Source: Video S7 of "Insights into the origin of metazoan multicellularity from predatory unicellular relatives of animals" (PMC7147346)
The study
The authors isolated three freshwater unicellular holozoans, protists related to animals, kept them in clonal culture, and used light and electron microscopy to describe their cells, behaviour and life cycles.

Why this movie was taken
It is part of the basic description of the life cycle of one species, Syssomonas multiformis (clone Colp-12, from a freshwater pool in Vietnam). Living, untreated cells were observed in culture at about 22 °C, by differential interference contrast (DIC) with a 63x water immersion objective and an analog video camera. There is one panel and no fluorescent marker; the blue tint does not report anything. The cultures were fed the flagellate Parabodo caudatus, grown with the bacterium Pseudomonas fluorescens, so other cells and bacteria may be in view; the frames do not label them. Swimming Syssomonas cells are given as 7–14 µm across. No scale bar or clock is printed, and the frame interval and playback speed are not stated.

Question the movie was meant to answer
What happens to a Syssomonas cell over time in culture, in its shape, contents and surroundings?

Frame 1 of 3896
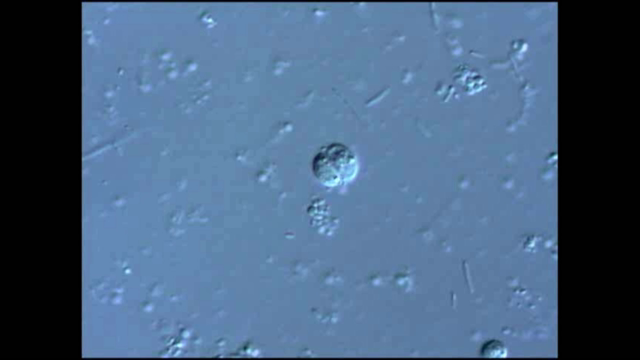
The central Syssomonas cell is rounded and shows no flagellum or filopodia, so it is probably in a resting, cyst-like stage rather than swimming or crawling. Syssomonas is a predatory relative of animals. Its swimmers drive themselves with a single posterior flagellum and feed on other eukaryotes, such as the Parabodo supplied here. The published description also reports amoeboflagellate, amoeboid and cyst stages, and says that the cyst can divide palintomically, cleaving repeatedly without growth between rounds so that one large cell becomes many small flagellates. The movie follows an untreated cell to see what becomes of its shape, contents and surroundings.

DIC contrast comes from gradients in optical path, so it shows boundaries and granules but does not identify them. The contents of this cell are already uneven: a cleft runs inward from a notch in its upper margin toward the lower edge, separating two or more rounded, granular masses within one nearly circular outline. Probably a first cleavage has begun or finished, but large food vacuoles pressed together could look similar, and no nuclei or cyst wall can be resolved. The granular clumps nearby may be bacteria or cell remains, and the rods are probably bacteria. Another round cell lies at the lower margin. Separate daughters moving independently would settle the reading.

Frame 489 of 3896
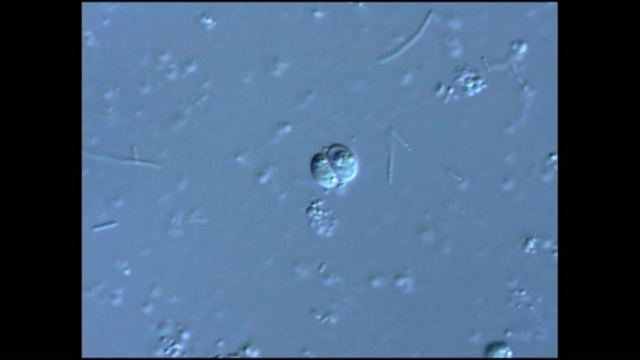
The central Syssomonas now looks like two daughter cells pressed together, which favours cleavage over the earlier alternative of crowded food vacuoles. A boundary from the upper notch to the lower margin can already be traced in the first frames and becomes straight and crisp, with a rounded edge on each half. A brief refocus near frame 43 shows another level of the cell where no clear partition crosses it, so the first cleavage was probably under way but unfinished at that depth. The pair stays about 15 µm across, judged by a 10 µm scale bar shown briefly, so the existing cytoplasm is being partitioned without obvious growth, as expected of palintomic division.

The daughters stay together, held by a cyst wall or by adhesion; neither can be resolved. The same refocus shows that the right-hand half already holds a round, crisp-rimmed body about 8 µm wide with a granular core. It was therefore not formed by the cleavage and is perhaps a vacuole. Neither daughter shows a flagellum, while nearby rods, probably bacteria, shift and turn and a blurred body, possibly a swimming flagellate, passes out of focus.

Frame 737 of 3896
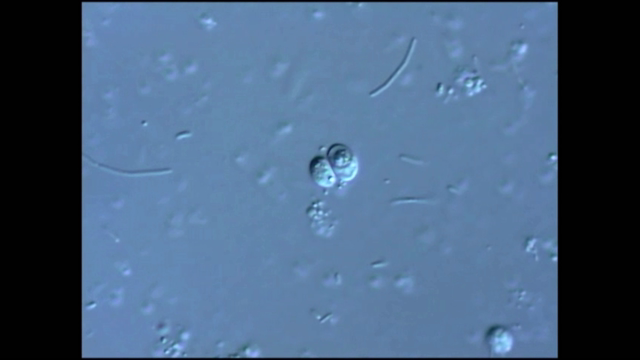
The two Syssomonas daughters have now completed their partition and are rounding up further, rather than cleaving again. At the level where the granular body is sharp, where the early refocus showed no clear boundary, a straight partition now spans the pair. The left daughter's lower end becomes rounder and the cleft opens slightly there. Cortical tension is probably pulling each daughter toward a sphere against whatever holds them together. The pair stays put and neither cell shows a flagellum, while rods around it keep turning and drifting, so it is probably resting on or stuck to the glass.

The rounded body in the right-hand daughter is sharply outlined again because of focus, at about the same 8 µm width, with a granular core, and fills roughly half the cell. That seems large for a nucleus, so it is probably a food vacuole holding prey remains, passed to one daughter in an unequal share of the contents. Encysting, undivided Syssomonas cells in another recording from this study also hold a large, rounded granular body, so a second cleavage is not needed to explain it.

The round cell at the lower margin has moved gradually further into view, by drift or slow crawling.

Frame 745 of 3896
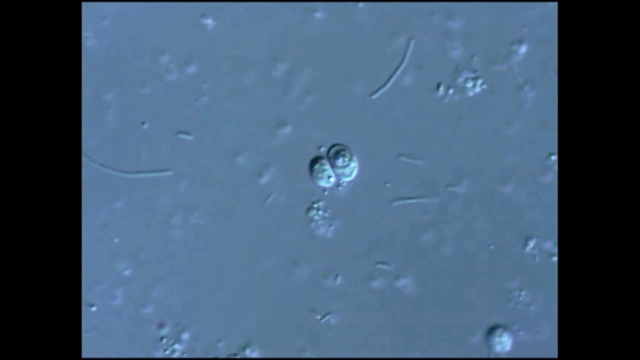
The two Syssomonas daughters did not visibly change over these eight frames. They keep the same outlines, the same cleft between them, and the same rounded, granular body in the right-hand cell, so neither further cleavage nor separation advances on this short scale. That body also holds its place and size, unlike a contractile vacuole caught filling or emptying, although the interval is too brief to rule one out. A stable food vacuole or an internal daughter both remain possible.

Around the pair, the short rods, probably bacteria, tilt and shift slightly, and one thin rod comes into focus just below and to the left of it. Small turns like these are what thermal jostling would produce, though weak swimming is possible. The pair stays in place while they move, consistent with the earlier suggestion that it rests on or sticks to the glass. The slight darkening of the field is an imaging change, not a cell response.

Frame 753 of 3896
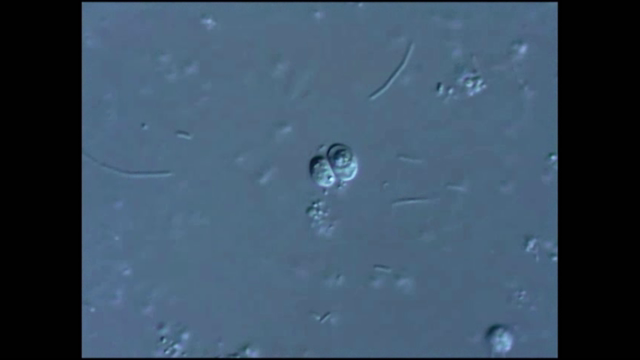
The paired Syssomonas daughters did not visibly change over these eight frames. Neither divides again, pulls away or grows a visible flagellum, and the right-hand daughter still holds its rounded, granular body at the same size. Any work now under way, such as nuclear division or digestion of a food vacuole, is therefore too slow or too poorly resolved in DIC to see on this scale, and the stillness does not show that the cells are dormant.

The round cell near the lower margin also stays in place, so its earlier shift is not continuing at a detectable rate. The long filaments, probably bacterial, keep their curvature and barely move, while the thin rod below and to the left of the pair fades from view, probably by tilting or drifting out of focus. The whole field dims together, which is an imaging change.

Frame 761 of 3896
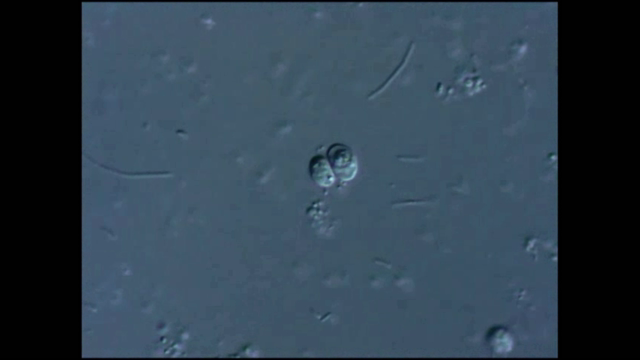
The two Syssomonas daughters did not visibly change over this interval. Both keep their rounded outlines and the cleft between them, and neither shows a new furrow or a flagellum. The right-hand daughter still holds its granular body at the same size and position. That continues to fit a slowly digested food vacuole better than a contractile vacuole, but it does not exclude an internal daughter cell.

The movement is again in the surrounding rods, probably bacteria. One to the left of the pair foreshortens as if tipping toward end-on, one to the right levels out and sharpens, and a faint short rod appears beneath the long curved filament, probably drifting into the focal plane. These mixed, small turns suggest thermal jostling rather than a current or a shared response to the pair. The daughters and the round cell near the lower margin stay put, so the rods' motion says nothing about division. The field's further dimming is an imaging change.

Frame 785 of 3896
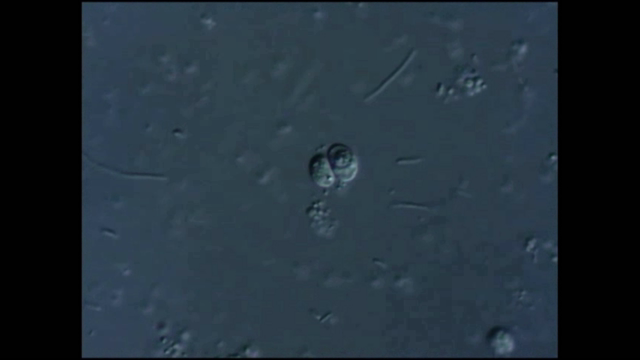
The two Syssomonas daughters did not visibly change over these 24 frames. They stay pressed together along the same cleft, with no new furrow, flagellum or sign of separation, and the right-hand daughter keeps its rounded, granular body at the same size and place. No second cleavage is visible, and the body is still either a slowly digested food vacuole or an internal daughter. The round cell near the lower margin also holds still.

Only the free rods and filaments, probably bacteria, move. The longer rod to the right of the pair swings from one slight tilt to the opposite, while the shorter rod above it tips the other way. Such small, uncoordinated turns again fit thermal jostling, with no sign of a shared current. The continued even dimming is a change in illumination or camera gain; the objects can be followed through it, so it does not mark a break in time.

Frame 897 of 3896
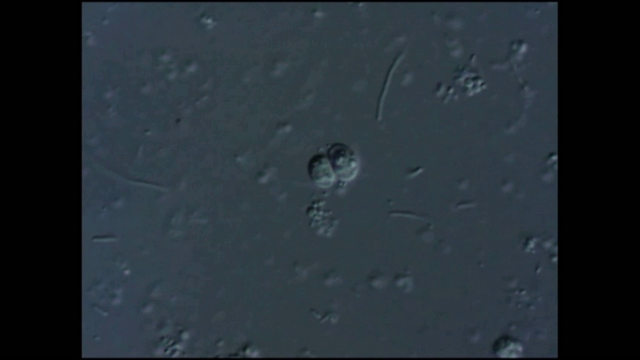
The two Syssomonas daughters stay paired and do not cleave again, but the left one now looks slightly broader and rounder. That would fit continued rounding under cortical tension. However, the focal plane shifts partway through, so the change in outline may be optical. The granular body in the right-hand daughter also loses its crisp lower edge, first abruptly with the refocus and then partly recovering. This is no evidence that a vacuole has emptied or been digested, and its identity stays open. Neither daughter shows a clear flagellum.

The round cell near the lower margin edges slowly outward while the pair stays put, reversing its earlier shift into view. It is therefore probably only loosely attached, drifting or creeping. The long filament above and to the right of the pair, probably bacterial, gradually swings steeper and looks more curved, while the short rods turn independently.

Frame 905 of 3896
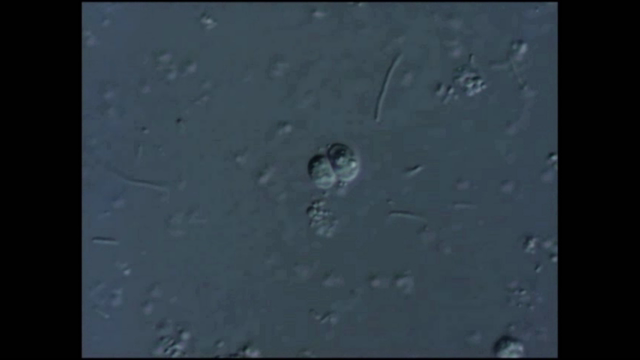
The two Syssomonas daughters did not visibly change over these eight frames. They remain pressed together along the same cleft, with no new furrow and no visible flagellum, and the left one keeps the rounder outline it showed after the refocus without broadening further. Rounding therefore either has paused or is too slow to see here, and this interval cannot separate it from the optical effect. The right-hand daughter's granular contents also stay in place, leaving the choice between food vacuole and internal daughter open.

The round cell near the lower margin barely shifts, so its outward drift or creep is not clearly continuing. The free rods, probably bacteria, tilt independently: the far one to the right of the pair loses contrast, probably by leaving the focal plane, while the long filament above the pair swings only slightly. This again fits thermal jostling. The brightening shared across the field is an imaging change.

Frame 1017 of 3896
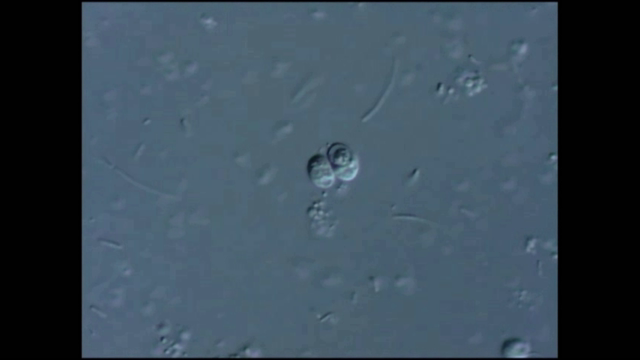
The two Syssomonas daughters stay paired without a further cleavage, and the granular body in the right-hand daughter has persisted. Its curved lower edge gradually becomes crisp again, enclosing a granular core beside smoother cytoplasm, at about its earlier size and place. The earlier blurring was therefore probably optical, and the body had neither emptied nor been digested. Such persistence argues further against a contractile vacuole, which would collapse between fillings, but a slowly digested food vacuole and an internal daughter both remain possible. Neither cell shows a flagellum or begins to separate.

The round cell near the lower margin edges slightly outward again while the pair stays put, so slow drift or creep has resumed. A thin thread now shows on its side away from the pair. This is probably the single flagellum of a second Syssomonas, although an adhesive thread would look similar. The long filament above the pair, probably bacterial, straightens and then bows the opposite way as its lower end swings toward the daughters. A curved filament rolling about its long axis could look like this, as could active bending; the independent turning of nearby rods still fits thermal jostling.

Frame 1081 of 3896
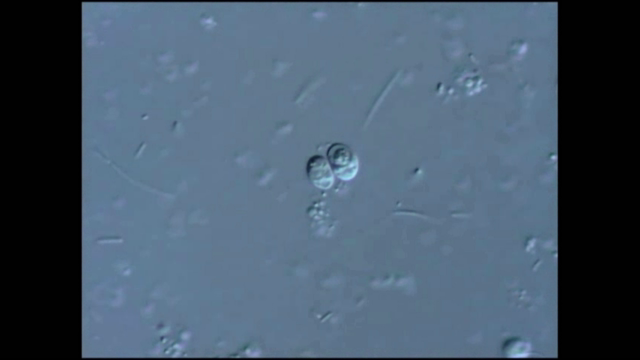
The two Syssomonas daughters remain paired, with no second cleavage, separation or visible flagellum. The left daughter's lower edge looks slightly crisper and its outline more oval, but with such a small change a focus difference is as likely as a change in shape. The right-hand daughter still holds its rounded body with a granular core at the same size and place, so neither rapid digestion nor emptying is apparent. That still leaves a slowly digested food vacuole or an internal daughter. The round cell near the lower margin barely moves, so its outward creep has largely paused.

The long filament above the pair, probably bacterial, loses its bow gradually and then stays nearly straight. Rolling of a stiff, curved filament until it is seen edge-on would explain this without active bending, although flexing is not excluded. To the right of the pair, one rod foreshortens to a dot as it tips end-on while another levels out and sharpens, again fitting independent thermal turning.

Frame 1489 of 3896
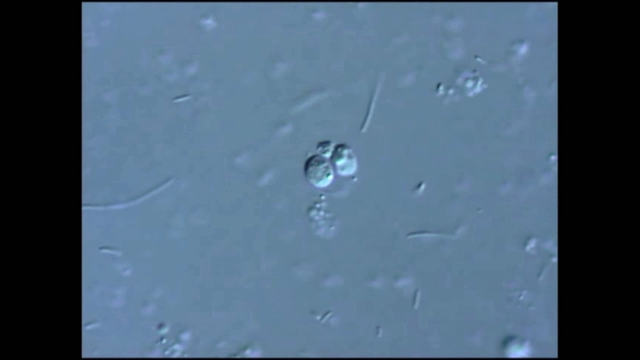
The right-hand Syssomonas daughter has apparently expelled its rounded granular body, probably egesting undigested prey remains by fusing the food vacuole with the cell surface. After hundreds of stable frames, the granular core first loosens and spreads until it nearly fills the clear vacuole around it, at about frames 1121–1184. The body then loses its rim and bulges out of the daughter's upper end, and by about frame 1260 it sits outside as a dark, granular clump in the notch between the two cells. The clump is about 5–6 µm wide, against about 8 µm for the vacuole, as expected if fluid was lost or left behind. The daughter left behind is smaller and more evenly textured. This favours a food vacuole over an internal daughter, although a small cell budded off by unequal cleavage is not excluded; later growth of a flagellum or movement would show that.

The left daughter becomes broader and rounder, perhaps because its neighbour now presses on it less. A thin arc also appears below the pair, separated from the cells by a clear gap. It is probably a cyst wall or shared envelope, which would help explain why the daughters and the expelled clump stay together.

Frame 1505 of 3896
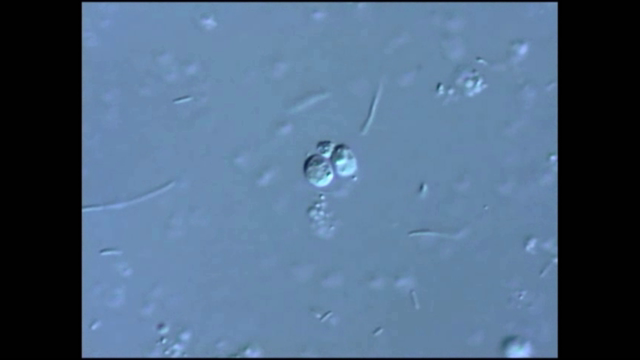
The two Syssomonas daughters and the small granular body between them did not visibly change over these 16 frames. The body keeps its size, its dark granules and its place in the notch, without dispersing, moving on its own or growing a visible flagellum. That fits egested prey remains, but the interval is too short to exclude a small, unequally cleaved cell. Neither daughter shows a new furrow, and the right-hand one does not refill with a vacuole.

The small body stays put while free rods nearby, probably bacteria, keep turning. One below and to the right of the group swings through vertical to the opposite tilt, and a shorter one near the lower margin rotates and sharpens. Something therefore probably holds the small body against the daughters, either adhesion or the suspected envelope, whose faint arc persists below them. That arc is still too weak to identify as a cyst wall.

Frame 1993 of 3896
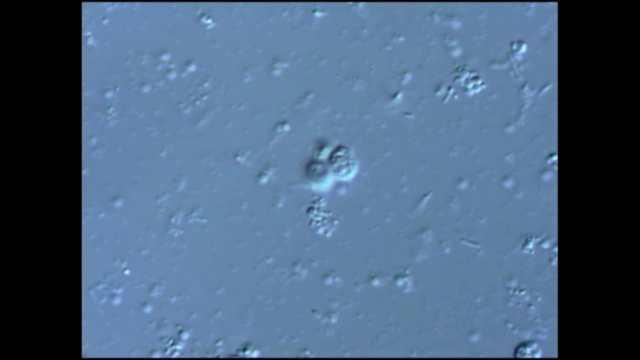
The Syssomonas group stays together as two daughters and one small granular body, with no further cleavage, separation or visible flagellum. The right-hand daughter does not stay round. Around frames 1720–1850 its lower end becomes broad and blocky, with corners, and it then rounds up again. Its cortex is therefore deformable, perhaps contracting locally or pressing against the suspected envelope, and this brief shape change does not develop into a furrow.

The focal plane moves repeatedly, which reveals how the group is stacked. At low planes, where the bacteria-like clumps are sharp, the right-hand daughter shows crisp granules while the left daughter and small body blur; at higher planes this reverses. The right-hand daughter therefore probably sits nearest the glass, with the other two partly above it, so its apparent shrinkage in my egestion note may have been partly a depth effect. The small body stays in place, still fitting either egested remains or an unequally cleaved small cell.

The round cell near the lower margin is also sharp at the low plane and edges slightly outward, its thin thread again visible, consistent with creeping or loose attachment. Blurred round bodies appear briefly elsewhere and leave, probably free-swimming flagellates of unknown species.

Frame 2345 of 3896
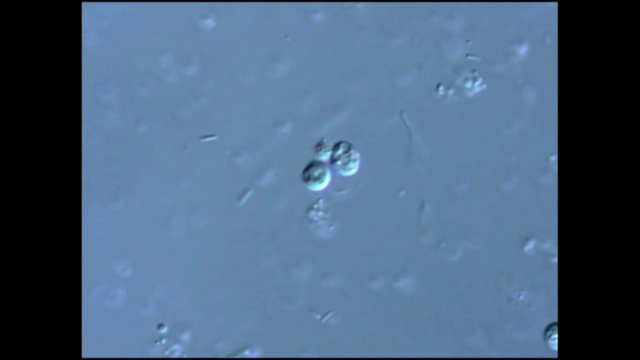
The two Syssomonas daughters are loosening their contact and rounding up within what is probably a shared envelope. Their centres move from about 10 to about 11.5 µm apart through several focus changes, until two nearly spherical cells meet at only a narrow contact; cortical tension or weakening adhesion could do this. Neither cleaves again or shows a flagellum, and the small granular body stays in their notch without independent movement, still fitting egested remains.

The left daughter keeps blurring at planes where the clumps on the glass are sharp and recovers at a higher plane, so it still sits partly above the right one. The right-hand daughter's several rounded compartments are probably vacuoles or reserve granules brought into focus. The thin arc beneath the pair again curves around it, strengthening the cyst-wall reading.

A granular, oval cell about as large as a daughter passes below and is soon gone, so it probably swims, though its species is unclear. The round cell near the lower margin moves outward faster late on, probably creeping or drifting.

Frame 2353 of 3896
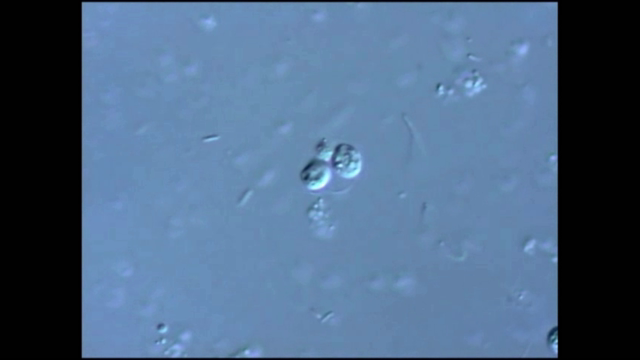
The two Syssomonas daughters did not visibly divide, separate or grow a flagellum over these eight frames. What becomes clearer is what may be holding them together: the thin arc below the pair now runs as a smooth, continuous curve from the left daughter's lower edge toward the right daughter's far side, enclosing a clear, granule-free space. A shared envelope, probably a cyst wall or the mother cell's covering, would look like this, with the rounded daughters no longer filling it. A slight focus change probably reveals the arc, so it need not be newly formed, and it cannot be followed around the small granular body.

The same focus change makes the daughters' contents look finely speckled, and the right-hand one's rounded compartments are less distinct. They may be granules at different depths rather than large vacuoles, as I suggested. The round cell near the lower margin keeps edging outward while the pair barely shifts, consistent with creep or drift.

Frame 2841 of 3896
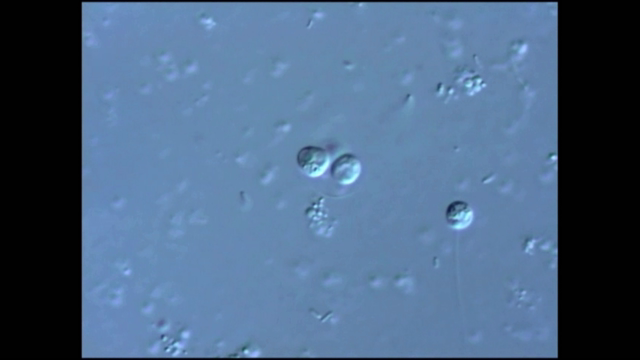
The Syssomonas pair is tumbling as a group inside its probable shared envelope. The daughters swing slowly from side by side to one above the other, the thin arc moving from beneath them to their flank and the small granular body keeping pace. Then they turn quickly, within about 40 frames near frame 2740, ending side by side with an arc below again. The small body swings behind a daughter in this turn and is left as a faint blur in the notch, so its loss is only optical or cannot be confirmed. Narrow gaps open between the daughters at times, so they may no longer be attached. My earlier view that the pair is stuck to the glass now looks wrong. Flow from swimmers or hidden flagellar beating could turn it, but neither daughter shows a flagellum or cleaves.

The round cell that has stayed near the lower margin turns back from the edge of the view, moves rapidly in toward the pair, then almost stops. It trails one long, nearly straight thread from the side facing away from the pair, probably the single posterior flagellum of a Syssomonas, now beating little. In another recording from this study a Syssomonas cell bears a similar single flagellum roughly 45 µm long. An adhesive thread is still possible.

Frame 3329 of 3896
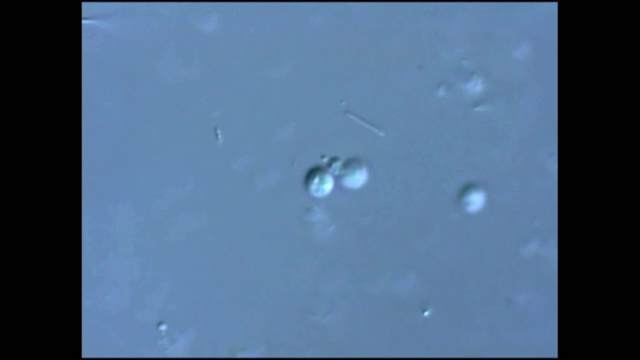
The Syssomonas daughters are now free to move independently inside their shared envelope, so cytokinesis is almost certainly complete and the envelope, rather than adhesion, is probably holding them together. A clear gap opens until their centres are about 14 µm apart, for cells 9–10 µm wide, before they drift back into near contact and shift relative to each other. The envelope is roomier than the original 15 µm cell: its partial arc now fits a circle of roughly 28 µm, against about 21–24 µm when the pair first turned. It may be swelling or softening, although so short an arc gives only a rough size. The cause of the motion could be outside flow or flagella too faint to see, as none is visible on either daughter.

The small granular body returns in sharp focus within the envelope's arc, so its earlier fading was optical. It shows no swimming of its own, still favouring egested residue over a tiny sister cell. At the final, higher focus the left daughter is sharp and the right one blurred, so the left probably sits higher.

The solitary cell shifts only slightly, and its thread, about 40 µm or four cell diameters long, bends gently without visible beating. A resting flagellum fits that length, but an adhesive thread remains possible; refocusing finally hides it.

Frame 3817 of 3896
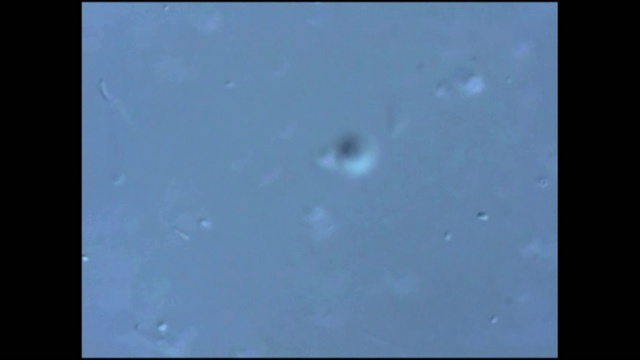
One Syssomonas daughter has probably left the shared envelope, completing its release as a separate cell. The two first wheel round each other and change places, staying close together. The envelope's arc is last seen near frame 3600, and the group then spreads as the small granular body lies farther from the daughters, so the wall had probably opened or softened by then. At about frames 3725–3753 the daughter lying lower moves off and out of the view, covering about 25 µm in one seven-frame step. A blurred cell appears above at the same moment and passes to the other side, most likely a swimmer, although an exchange of identities during the refocus is not excluded. A flagellum probably powered the exit, but neither the rupture nor a beating flagellum is resolved on the daughters.

The remaining daughter stays beside the small body and is blurred at the end because the focus is higher. The small body does not swim off, further supporting egested residue. No second cleavage was visible, so my link to palintomy rests on a single division into two. The solitary threaded cell glided away early, and another threaded cell paused briefly nearby, both favouring flagella over adhesive threads.

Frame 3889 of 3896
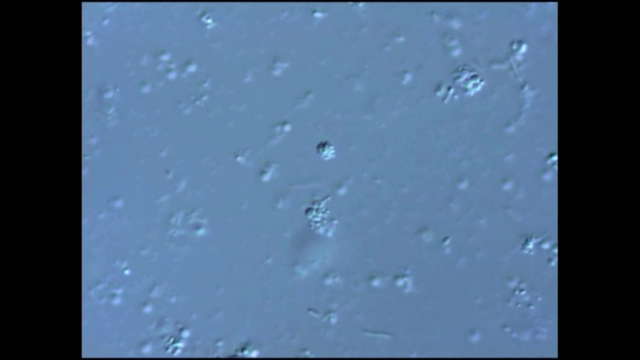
The second Syssomonas daughter has now left too, so both products of the single observed division have dispersed and only the small granular body remains. The daughter can be followed as it goes: it pulls away from the body, moves about 12 µm and then about 50 µm in successive seven-frame steps, and pauses far below as a blurred round cell. Such acceleration is far faster than the drift of the rods, so it probably swims with a flagellum, although none is resolved. When the earlier focal plane returns, the body is still in place and the daughter beside it is gone, so this is a departure and not a focus effect. A blurred round cell, perhaps the same daughter or another swimmer, later comes back toward the body above the plane of the clumps on the glass.

Focusing down shows the body as a compact ball of granules, staying put with no flagellum or movement of its own. That strengthens the reading of egested prey remains over a tiny sister cell, although a dormant cell is not strictly excluded. It stays without either daughter and is sharp with the clumps, so it is probably settled near the glass or held by envelope remnants. No envelope is visible around it, so whether the wall ruptured or dissolved remains unknown.

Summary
The system is a small division cyst: one Syssomonas cell becomes two, sheds waste and releases its daughters. Times are frame numbers, because the real interval is unknown. At frame 1 the rounded cell, about 15 µm across, already had an internal cleft, though an early refocus near frame 43 showed a level without a clear partition. By frames 489–737 a straight boundary separated two daughters, so only the end of division was seen. The pair did not visibly grow. From the start, the right-hand side held a granular body about 8 µm wide, probably a food vacuole. Its core loosened and spread at about frames 1121–1184, and by about 1260 a clump 5–6 µm wide lay outside in the notch, probably egested prey remains. Both daughters were nearly spherical by frame 2345, with a thin arc, probably a cyst wall or shared envelope, around their free side. They turned together by 2841 and moved independently by 3329, with centres up to about 14 µm apart, so cytokinesis was almost certainly complete. The arc was last seen near 3600. One daughter probably left at about 3725–3753 and the other at about 3816–3837, leaving the granular clump behind. Flagella probably powered the exit, but none was resolved on either daughter.

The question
The movie answers it partly. A rounded Syssomonas divides into two without obvious growth, sheds a granular body, and its daughters disperse from a probable envelope. Division is supported by frames 1, 489 and 761; the change in contents by 1081 and 1489; the envelope by 2345 and 2353; independent movement by 3329; and departure by 3817 and 3889. The surrounding rods, probably bacteria, turned passively and showed no clear response to the cell. A second cell, which stayed near the lower margin and then moved closer, carried a thread about 40 µm long, probably the flagellum of another Syssomonas. The start of cleavage, nuclear division, daughter flagella and wall opening are not resolved. Only one division is visible, so repeated palintomic cleavage is not shown. Without a clock, no rates can be given.

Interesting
First, the granular body was present before cleavage was complete, stayed with one daughter and was apparently expelled before release (frames 1081–1489). Dividing cells may pass prey remains on unequally and discard them. I am fairly sure of the expulsion, because it can be followed, and moderately sure that the clump is prey residue, since an unequally cleaved small cell is not strictly excluded. Labelled prey plus a DNA stain would distinguish residue from a nucleated cell.

Second, the daughters turned together and then shifted independently inside the envelope (2841–3329), while its partial arc came to fit a larger circle. They may regain flagellar beating before release and use it to help stretch or open the wall. Confidence is low, because outside flow could move them and a short arc gives only a rough size. High-speed imaging with tracer beads outside the envelope, or tubulin labelling of fixed cysts, would test this.

Third, the daughters left one after the other while the clump stayed (3725–3889), after the arc had faded from view. A local opening could release them singly, with wall remnants or the glass holding the clump. I am fairly sure the exits were staggered, but unsure of the mechanism. A wall stain such as calcofluor or a lectin, if it binds, followed through release would distinguish local rupture from general dissolution.

